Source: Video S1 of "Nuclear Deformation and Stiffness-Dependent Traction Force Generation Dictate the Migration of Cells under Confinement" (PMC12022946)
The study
The authors print microtunnels of gelatin methacryloyl (GelMA) hydrogel with patterned UV light, setting the tunnel width and wall stiffness, and film how cells migrate through them. The cells here are MDA-MB-231 (MB231) human breast cancer cells, about 17.5 µm in diameter when unconfined.

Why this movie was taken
It compares cells in 8 µm wide tunnels with walls of three stiffnesses. Three panels from left to right: 4%, 8% and 16% GelMA, with measured wall moduli of about 3.2, 8.3 and 17.8 kPa. Imaging is bright field, with no fluorescent marker. Tunnels are 100 µm long, with walls about 20 µm high. The printed clock runs from 1 to 293 min over 293 frames, about 1 min per frame. No scale bar is visible in the frames shown.

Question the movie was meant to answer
How do cells move through a tunnel of this width, and does the time they spend inside depend on wall stiffness?

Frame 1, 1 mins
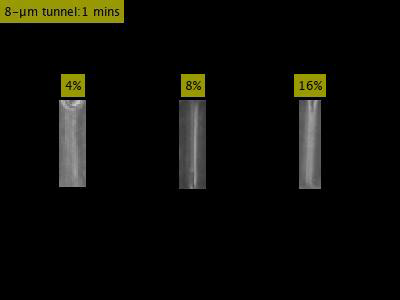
MDA-MB-231 breast cancer cells are about to be tested against a gap less than half their resting diameter: about 17.5 µm of cell must fit between GelMA walls 8 µm apart. To pass, a cell has to lengthen along the tunnel, and its nucleus, the largest and stiffest organelle, usually sets the limit. In other confined cells, actin polymerisation extends the front, integrins grip the walls (gelatin carries binding sites for them), and myosin II contraction helps move the nucleus and rear, although in stiff channels migration can continue with little contractility (PMC9110550). Wall stiffness could act in opposing ways. A soft wall may yield and spare the nucleus some deformation, whereas a stiff wall forces the cell to do the deforming but gives firmer traction. The three gels, about 3.2, 8.3 and 17.8 kPa, probe that balance through the time spent inside.

At 1 min the tunnels look almost unoccupied. In the softest gel, a rounded, textured edge sits at the tunnel mouth, probably the front of a cell beginning to enter. The 8% tunnel shows mainly the lengthwise lines of its walls, with a faint dark mark at the opposite end that could be the first trace of a cell. In the 16% tunnel, short dark streaks at the mouth could be a thin leading protrusion or just the entrance walls; without a marker, later movement must decide.

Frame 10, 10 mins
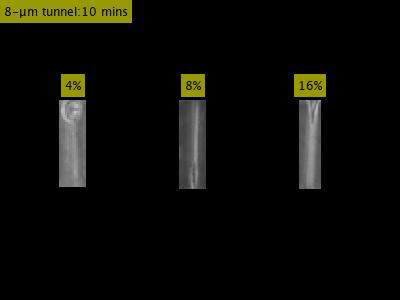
All three tunnels now have a cell entering, and the shape of its front differs between gels. In 4% GelMA, the rounded cell pushes in steadily and most of its body is now inside, still broad and wider than the lines marking the channel. The soft walls have probably been pushed aside, sparing the cell much of the squeeze, though it could partly ride above them. In 16% GelMA, the mouth streaks lengthen into a tapering wedge, so they were a leading protrusion; actin polymerisation probably drives this narrow front while the bulky nucleus lags outside.

The 8% cell enters from the opposite end, where the faint mark has grown into a slender, pointed front. If each panel spans the 100 µm tunnel, all three fronts advanced roughly 11–15 µm in nine minutes, too similar and too early to rank the stiffnesses. Entry shape, not speed, is what separates them so far.

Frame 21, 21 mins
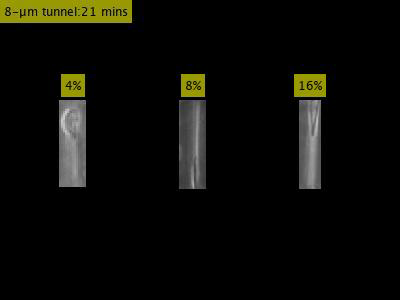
The cell in 4% GelMA now moves as a whole body rather than just extending its front: its rear has come clear of the entrance, while its leading side has narrowed from a dome to a blunt point aimed down the channel. If the panel spans 100 µm, the front advanced nearly 20 µm, with a slower stretch in the middle. The body still looks about 20 µm across, more than twice the nominal width. It therefore deforms little overall, either because the soft walls give way or because it sits partly above them; bright field cannot separate these.

The 16% cell keeps driving its wedge forward, by roughly 14 µm, but its wider rear still reaches the mouth, so entry is incomplete and its nucleus probably lags. The slender 8% front gained only about 6 µm. Progress now differs between tunnels, but not in order of stiffness, and with one cell per gel this could be ordinary cell-to-cell variation.

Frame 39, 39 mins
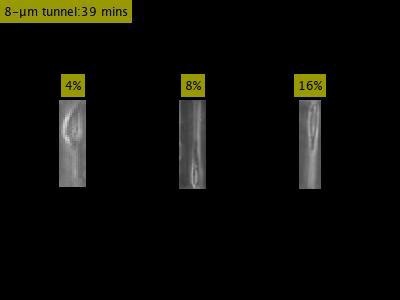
All three cells now take on the elongated form that confinement demands, and the 16% cell has completed its entry. Its open wedge has closed behind into a spindle roughly 50 µm long and 10 µm wide, so its nucleus, though not visible, is presumably inside. Its front gained about 17 µm, if the panel spans the tunnel. The rear probably came in by actomyosin contraction while the front kept its grip on the stiff walls.

The 8% cell's bulk follows its slender front late: a narrow, closed body appears just inside the mouth only in the last few minutes. This fits a thin protrusion exploring first and the bulkier part being squeezed in afterwards.

The 4% cell advanced its front only about 11 µm, mostly by stretching, since its rear tapers but hardly moves. That tempers the earlier view that it deforms little, although it stays by far the broadest. Soft walls spare it shape change, so far without making it faster.

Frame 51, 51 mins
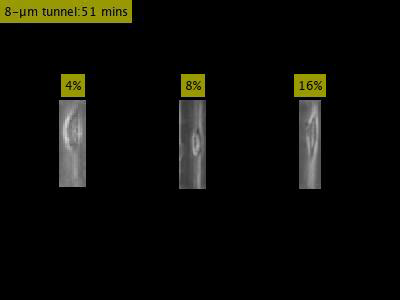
The 8% cell has completed its entry with a front-then-rear cycle. First the body slides in behind its thin tip. Then, between about 47 and 49 min, the rear snaps forward by about 14 µm while the front barely moves. The cell shortens from roughly 45 to 30 µm but stays about 9 µm wide, close to the channel's width. This probably reflects rear adhesions letting go under myosin II tension, with the front still gripping.

The 16% cell also pulls in its rear, by roughly 12 µm within the single minute between 41 and 42 min. As the rear comes in, a textured bulge swells from one flank and makes the smooth spindle lopsided, then shrinks while the cell begins to stretch again. Contraction has probably pushed cell contents sideways, as a bleb or a lobe that dents or overrides the wall. Its front gains only about 10 µm.

The 4% cell creeps just a few µm and stays broad, so yielding walls still bring no speed advantage; weak traction is one possible reason. For now the body in the intermediate gel moves fastest, but in single cells this may just reflect their phase in the cycle.

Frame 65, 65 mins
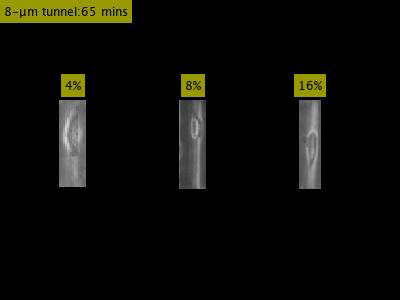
The 16% cell completes a clear stretch-and-retract cycle, the same sequence the 8% cell showed earlier. Until about 60 min its front creeps forward by roughly 12 µm while the rear hardly follows, stretching the cell to more than 50 µm. The front then stalls and the rear pulls in by about 15 µm in five minutes, leaving a shorter cell with a blunt back. Probably tension builds until the rear adhesions release and myosin II draws the rear forward.

The 8% cell now travels as a compact body with no visible long protrusion. Its rear gains about 19 µm and its front only about 11 µm, so it keeps shortening, from roughly 30 to 22 µm, as the back catches up. It moves fastest in the first five minutes, then slows as it nears the exit.

The 4% cell shifts only a few µm and stays broad. The stiffest gel's burst supports the earlier caution that short-term speed reflects cycle phase, but the softest gel's cell remains the slowest.

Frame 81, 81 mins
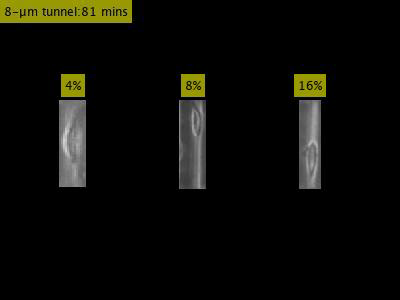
The 16% cell runs another stretch-and-retract cycle. Its front advances about 10 µm while the rear stays put, drawing the cell into a long spindle. Within the single minute from 80 to 81 min the rear then snaps in by roughly 14 µm. This is its third visible rear retraction, after those near 42 and 63 min, so release of rear adhesions under myosin II tension may recur about every 20 min. A sideways bulge shows on the same flank just behind the new rear after each retraction and has moved along the tunnel with the cell. It is therefore more likely cell contents displaced by contraction than an attachment left on the wall.

The 8% cell stops moving as a compact body and re-extends: its front gains about 10 µm and its rear only about 3 µm, lengthening it to roughly 30 µm. Both fronts are now near their exits.

The 4% cell's front also gains about 7 µm, and its broad bulge follows by a similar amount, mostly between 70 and 78 min, while a tapered rear trails. The soft wall still seems to yield. This cell remains furthest from its exit but is not stalled, so its earlier slowness was partly a pause.

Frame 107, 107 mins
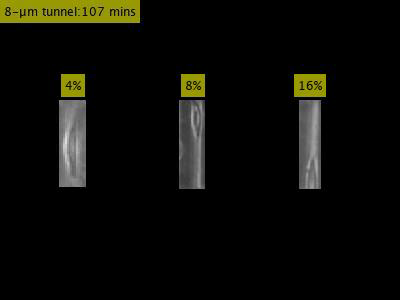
The leading cells now approach or meet the exits, and the rear becomes the limiting step. The 16% cell's retraction continues: its rear draws in another 15–18 µm between 81 and 85 min, shortening it to a compact body. Its front then reaches the end of the panel by about 90–94 min, but its rear stays put for some 20 min and changes from blunt to a long taper. The front and probably the bulk are moving out while rear adhesions hold, which fits another stretch phase but no longer a regular 20-min rhythm.

The 8% cell makes almost no net progress. Its front stops about 5–7 µm short of the exit by about 86 min, if the panel spans the tunnel, and its tail lengthens backward several µm, then shortens again, suggesting tension without lasting traction, or a pause in polarity.

The 4% cell is now the steadiest: its front gains roughly 15–18 µm, about half of it between 104 and 107 min, and its body becomes longer and narrower. It is therefore closing the gap, and its broad shape was not fixed by the soft walls.

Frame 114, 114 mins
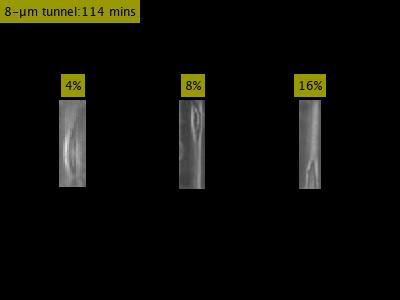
The 4% cell is the only one still making clear headway. Its broad middle shifts about 4–6 µm toward the exit, with much of that in the last two minutes, while its front gains little, so the bulk is now catching up with a front that had extended earlier. A long curved taper still trails toward the entrance. It could be a tail held by rear adhesions, or the bowed soft wall closing behind the bulge; bright field cannot separate them.

The 16% cell's rear stays a pointed taper and edges out at most about 3 µm, with no snap like the earlier retractions. Contractile tension is probably present but not enough to free the last rear adhesions.

The 8% cell still fails to leave. Its body sits about 2 µm further back, barely beyond frame-to-frame variation, and its thin tail persists, consistent with the stall noted earlier. In the two stiffer gels, late waiting near the exit, not just squeezing inside, is adding to residence time.

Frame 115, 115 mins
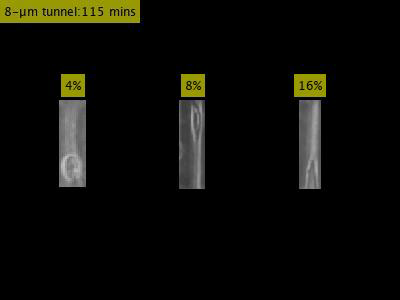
The 4% cell abruptly gives up its stretched shape and rounds up. Within one frame, its long bulge and curved taper are replaced by a compact oval near the exit, roughly 20–25 µm across. Its rear boundary moves forward by some 20–30 µm, if the panel spans the tunnel, while its front stays near its previous position. This is mainly recoil of the back, not a forward stride, and is faster than any earlier retraction here. Stored tension and myosin II contraction probably pulled the cell in when the rear adhesions gave way.

Behind it, the bowed channel lines are straight again, so the soft wall probably sprang back elastically as the cell withdrew. The rounded cell is still far wider than 8 µm, so it either holds the wall apart locally or has popped partly above the channel. A jump between single frames could also hide a skipped interval.

The 8% and 16% cells do not visibly move, so their waits near the exits continue.

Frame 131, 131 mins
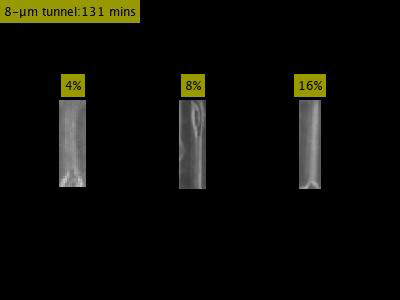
The 16% cell finally frees its rear and is almost out. Its long taper holds until 120 min, then by 123 min its back has sprung forward by roughly 20–25 µm, if the panel spans the tunnel, more than half of it in the first minute, and becomes a shallow arch at the exit. After the long wait, this probably reflects sudden release of the last rear adhesions, with myosin II tension drawing in the back. The last 5–10 µm then stays put to 131 min, so it has not fully cleared the tunnel.

The 4% cell also leaves in steps. The rear of its rounded body gains about 8 µm by 120 min, nearly pauses, then advances another 9 µm or so, mostly between 123 and 124 min, and stops as a peaked, still broad remnant at the exit. Rounding at 115 min was therefore not loss of motility.

The 8% cell, after a long hold, only begins to edge forward by a few µm after about 128 min, and its slender tail persists. The intermediate gel now holds its cell longest, so residence time does not follow stiffness in these three cells.

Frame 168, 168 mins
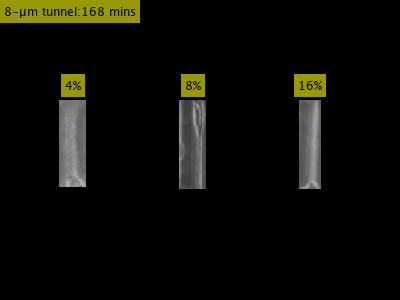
The 8% cell is still contracting and stretching, but it does not turn this into lasting travel. Up to about 140 min it moves forward as a whole: its front closes the last few µm to the exit and its tapered rear draws in by roughly 6 µm. It then slips back. From about 153 min the tail lengthens toward the entrance, peaking near 160–162 min, and by 168 min the rear is about where it started and the front has eased back about 2 µm. Myosin II tension is probably shortening the cell without a lasting release of the rear or a firm front hold. Weakened polarity or reluctance to leave at the exit would look similar. The stall is therefore not inactivity.

The 4% cell keeps its peaked rear at the exit until about 149 min, then lowers it by roughly 5 µm by 155 min, leaving a low arch. Most of it is now probably outside. That is the last moment its clip records, because nothing in it changes afterwards.

The 16% remnant reshapes only slightly until 136 min, and from then its clip is held on its last frame, so its extra waiting should not be counted.

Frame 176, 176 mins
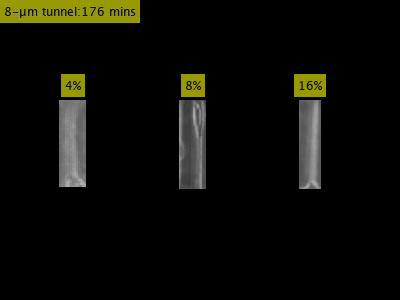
The 8% cell stays parked just inside its exit, in the same stalled state. Its tapered rear sits at most about 2 µm further toward the entrance, if the panel spans the tunnel, which is barely above frame-to-frame variation, and its rounded front gains no ground. The outline becomes a slightly smoother teardrop, with no snap of the rear and no new protrusion. The larger shortening and stretching seen before 168 min has therefore quietened. Front and rear adhesions are probably holding against each other with little polarised actin growth to break the balance. The nucleus is unlikely to be the main obstacle, since this body already slid along the same 8 µm channel earlier, unless the exit is locally narrower.

The 4% and 16% clips are both held on their last frames, so only the 8% cell's wait can be counted.

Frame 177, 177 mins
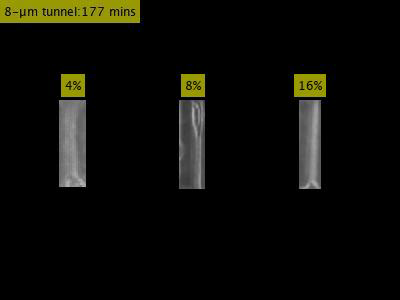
The 8% cell remains stalled just inside its exit, and nothing in this minute breaks the balance between its front and rear. Its rounded front and tapered rear keep the same positions along the channel, with no new protrusion and no retraction. The slight sideways displacement is shared by the cell and its channel walls, so it is a shift of the image rather than migration or the wall yielding.

One minute is too short to tell a settled arrest from a pause. Earlier rear releases in these tunnels were abrupt after long waits, so the quiet could still end suddenly if adhesions are holding against myosin II tension. The 4% and 16% remnants at their exits are unchanged and add no new evidence about residence time.

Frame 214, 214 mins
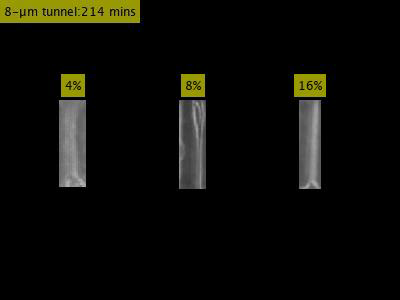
The 8% cell has now been held near its exit for about two hours, and it still changes shape without travelling. Its rear draws in by a few µm by about 185 min while its front presses about 4 µm closer to the exit. The rear then lengthens back by about 195 min, draws in again by 202 min, and lengthens once more by roughly 4 µm by 208 min and stays there, if the panel spans the tunnel. The front gives up most of its gain. The body ends as a slimmer, longer teardrop. These are weaker versions of the contraction and stretching seen between 131 and 168 min, so the quiet at 177 min was a pause rather than a settled arrest.

Myosin II probably still pulls the rear, but the rear re-extends instead of releasing, perhaps because polarity is weak or the front lacks a firm hold beyond the exit. Part of the front may also lie outside the view.

The 4% and 16% clips are held on their last frames, so they cannot extend the residence-time comparison.

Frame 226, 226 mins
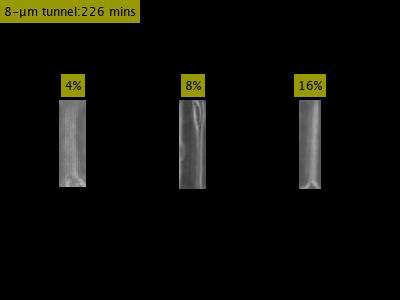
The 8% cell is shortening again from the back, another contraction in its long stall at the exit. Its slim teardrop changes little until about 217 min. The tapered rear then draws in over some six minutes and is nearly still again by 224–226 min, blunter and closer to the exit, so the body is shorter and rounder. The total draw-in is roughly 7 µm, if the panel spans the tunnel.

A shift spread over several minutes after a wait fits myosin II tension pulling in the rear as some adhesions slip, rather than the one-minute snap of a full release. It reverses the backward lengthening seen by 208 min. The front shows no clear advance beyond a µm or two, so this is shortening rather than exit. Similar contractions after 131 min were undone by re-extension, so only a rear that stays in would suggest the stall is breaking.

The 4% and 16% remnants remain unchanged and add no evidence about residence time.

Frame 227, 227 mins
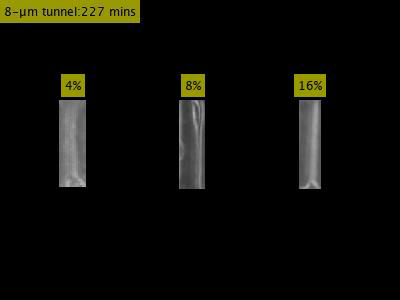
The 8% cell holds its newly shortened shape, so the contraction seen by 226 min has neither gone further nor been undone. Its rear still tapers to a point about 30 µm from the exit, if the panel spans the tunnel, and any movement is within frame-to-frame variation. The body looks slightly slimmer, but this is too small to separate from a change in focus. The small sideways displacement is shared by the cell and its channel walls, so it is image drift, not migration or wall yielding.

Rear adhesions have probably re-formed at the new position and are balancing myosin II tension, with no visible new protrusion to carry the front out. One minute cannot show whether the rear will stay in or lengthen backward again, as it did after earlier contractions.

The 4% and 16% remnants are unchanged and add no evidence about residence time.

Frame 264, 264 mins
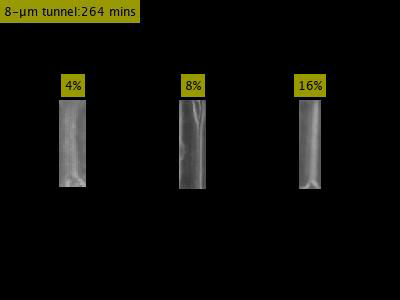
The 8% cell keeps the shortening it gained by 226 min and may be starting to break its stall. Its rear does not lengthen back toward the entrance this time. It creeps forward by about 6–7 µm without a snap, mostly between 234 and 250 min, if the panel spans the tunnel, and then holds to 264 min. Meanwhile the body changes from a slim, nearly closed teardrop to a V that widens toward the exit. Its rounded front fades from view around 250 min, and only faint, fluctuating marks return at the exit by about 260 min.

Part of the front and bulk has therefore probably moved or spread beyond the exit, giving myosin II a firmer anchor to pull the rear against. A shape change at the exit, without real outward movement, would look similar because the front is cut off. Exit remains incomplete, with a wedge still about 27 µm long inside, so rear adhesions probably still hold.

The unchanged 4% and 16% remnants add nothing to the residence-time comparison.

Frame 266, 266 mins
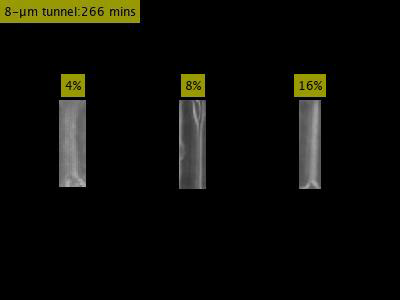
The 8% cell stays lodged at its exit, and these two minutes neither extend nor undo the slow forward creep of its rear. Its wedge still tapers to a point roughly 27 µm from the exit, if the panel spans the tunnel, with any displacement within frame-to-frame variation. The rear neither snaps in nor lengthens back toward the entrance, so rear adhesions are probably still balancing myosin II tension.

The wedge's sides look slightly more rounded at the exit. The faint mark there is no stronger than it was a few minutes earlier and fluctuates from frame to frame, so it does not show the cell's front edge coming back and neither supports nor weakens the suggestion that part of the bulk has moved out. The retained shortening since 226 min remains the better evidence that the stall may be easing, though two minutes cannot test it.

The 4% and 16% remnants are unchanged.

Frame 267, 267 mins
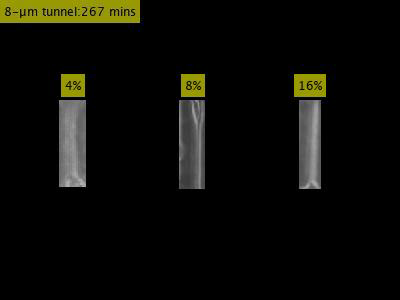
The 8% cell remains lodged at its exit, with adhesions at its tapered rear probably still holding against myosin II tension. The rear point has not moved measurably, so this is neither a release nor a renewed backward stretch. The cell, its channel walls and a neighbouring structure all shift sideways together, so that displacement is image drift.

The cell's sides still curve slightly inward toward the exit. This could mean that the front edge lies there rather than well beyond it, but the edge contrast has fluctuated over the past several minutes and the view is cropped at this point, so the position of the front stays open.

The 4% and 16% remnants are unchanged.

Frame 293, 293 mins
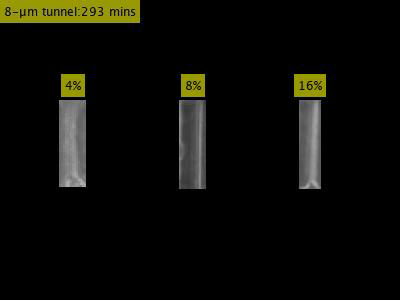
The 8% cell finally leaves its tunnel, by sudden release rather than gradual migration. Its tapered rear holds almost in place until 285 min, about 25 µm inside if the panel spans the tunnel. It then jumps about 9 µm within a minute and keeps drawing out by a few µm per minute, leaving only a thin oblique edge at 289 min and an empty channel by 290 min. The last rear adhesions probably gave way and myosin II tension drew the back out, perhaps helped by a firmer front hold beyond the view. The slow creep after 226 min may have been early easing, but the held rear remained the visible limit until the end. The channel lines now run straight and close together where the cell sat, so the wall probably recoiled elastically.

This cell stayed roughly 280 min, about 200 of them with its front within a few µm of the exit. The 4% and 16% cells were mostly out far earlier, although their clips end at 155 and 136 min with a small remnant still in view. Residence is therefore longest in the intermediate gel, but one cell per stiffness cannot establish a trend.

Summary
To pass a gap less than half their resting diameter, MDA-MB-231 cells lengthen along it, advance a narrow front and then bring in the bulk and rear. Actin polymerisation and myosin II probably drive these steps, but neither is visible here. All three cells are entering by 10 min. In 16% GelMA, the cell stretches into a spindle and retracts its rear near 42, 63 and 80–85 min, with a sideways bulge on its flank after each retraction. Its front reaches the exit by 90–94 min, but its rear springs forward only at 120–123 min. In 4% GelMA, the cell stays much broader than the channel and creeps until it abruptly rounds up at 115 min; its rear jumps again at 123–124 min, and little remains inside by 155 min. The 8% cell, travelling the opposite way, comes within about 7 µm of its exit by about 86 min and closes that gap only near 131–140 min. It shortens and re-extends there, about 200 min in all, before its rear lets go at 285–286 min and clears by 290 min.

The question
The movie answers this partly. It clearly shows how the cells move: by stretch-and-retract cycles and abrupt rear releases, with occasional compact sliding in 8% GelMA (51–65 min). The 16% cell is mostly out by 123 min and the 4% cell by 124–155 min, whereas the 8% cell stays roughly 280 min, so residence does not rise or fall steadily with stiffness. The frames at 131, 226 and 290 min show this best. The 8% and 16% fronts both near their exits by about 90 min, so their difference is mainly waiting there. One cell per gel cannot separate stiffness from cell variation. The same order does recur in the companion movies: the 8% panel runs longest with 5 µm tunnels (415 min, against 58 and 76 min) and again with HUVECs, and the authors describe a biphasic average passage time. The movie alone cannot test that average. The 4% and 16% clips stop at 155 and 136 min and are then held on their last frames, so complete exit is untimed.

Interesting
First, the 8% cell waits near its exit far longer than it takes to cross. Rear adhesions or lost polarity may limit departure more than nuclear squeezing. The wait is clear, provided the panel edge marks the exit; its cause is uncertain. Imaging labelled nuclei, paxillin and the space beyond the exit in many cells would test it.

Second, the 4% channel lines bow around the cell and straighten after it recoils at 115 min, suggesting that soft walls yield elastically and spare the cell deformation. MDA-MB-231 cells do measurably indent hydrogel channels of about 2.9 kPa, but their nuclei, modelled there at about 0.4 kPa, are softer than such walls (PMC11338266). A cell more than twice the channel's width may therefore also sit partly above the walls. Confocal imaging with beads embedded in the gel would distinguish these and measure wall strain.

Third, long holds end in sudden rear shifts in all three gels, often within one minute, suggesting that tension builds until adhesions fail. The shifts are well supported, the mechanism is not. In deformable collagen tracks, blocking contractility slowed fibrosarcoma cells but did not stop them (PMC9110550). Myosin II inhibition (blebbistatin) or altered integrin binding, with labelled adhesions, should change the timing of these releases if the idea is right.

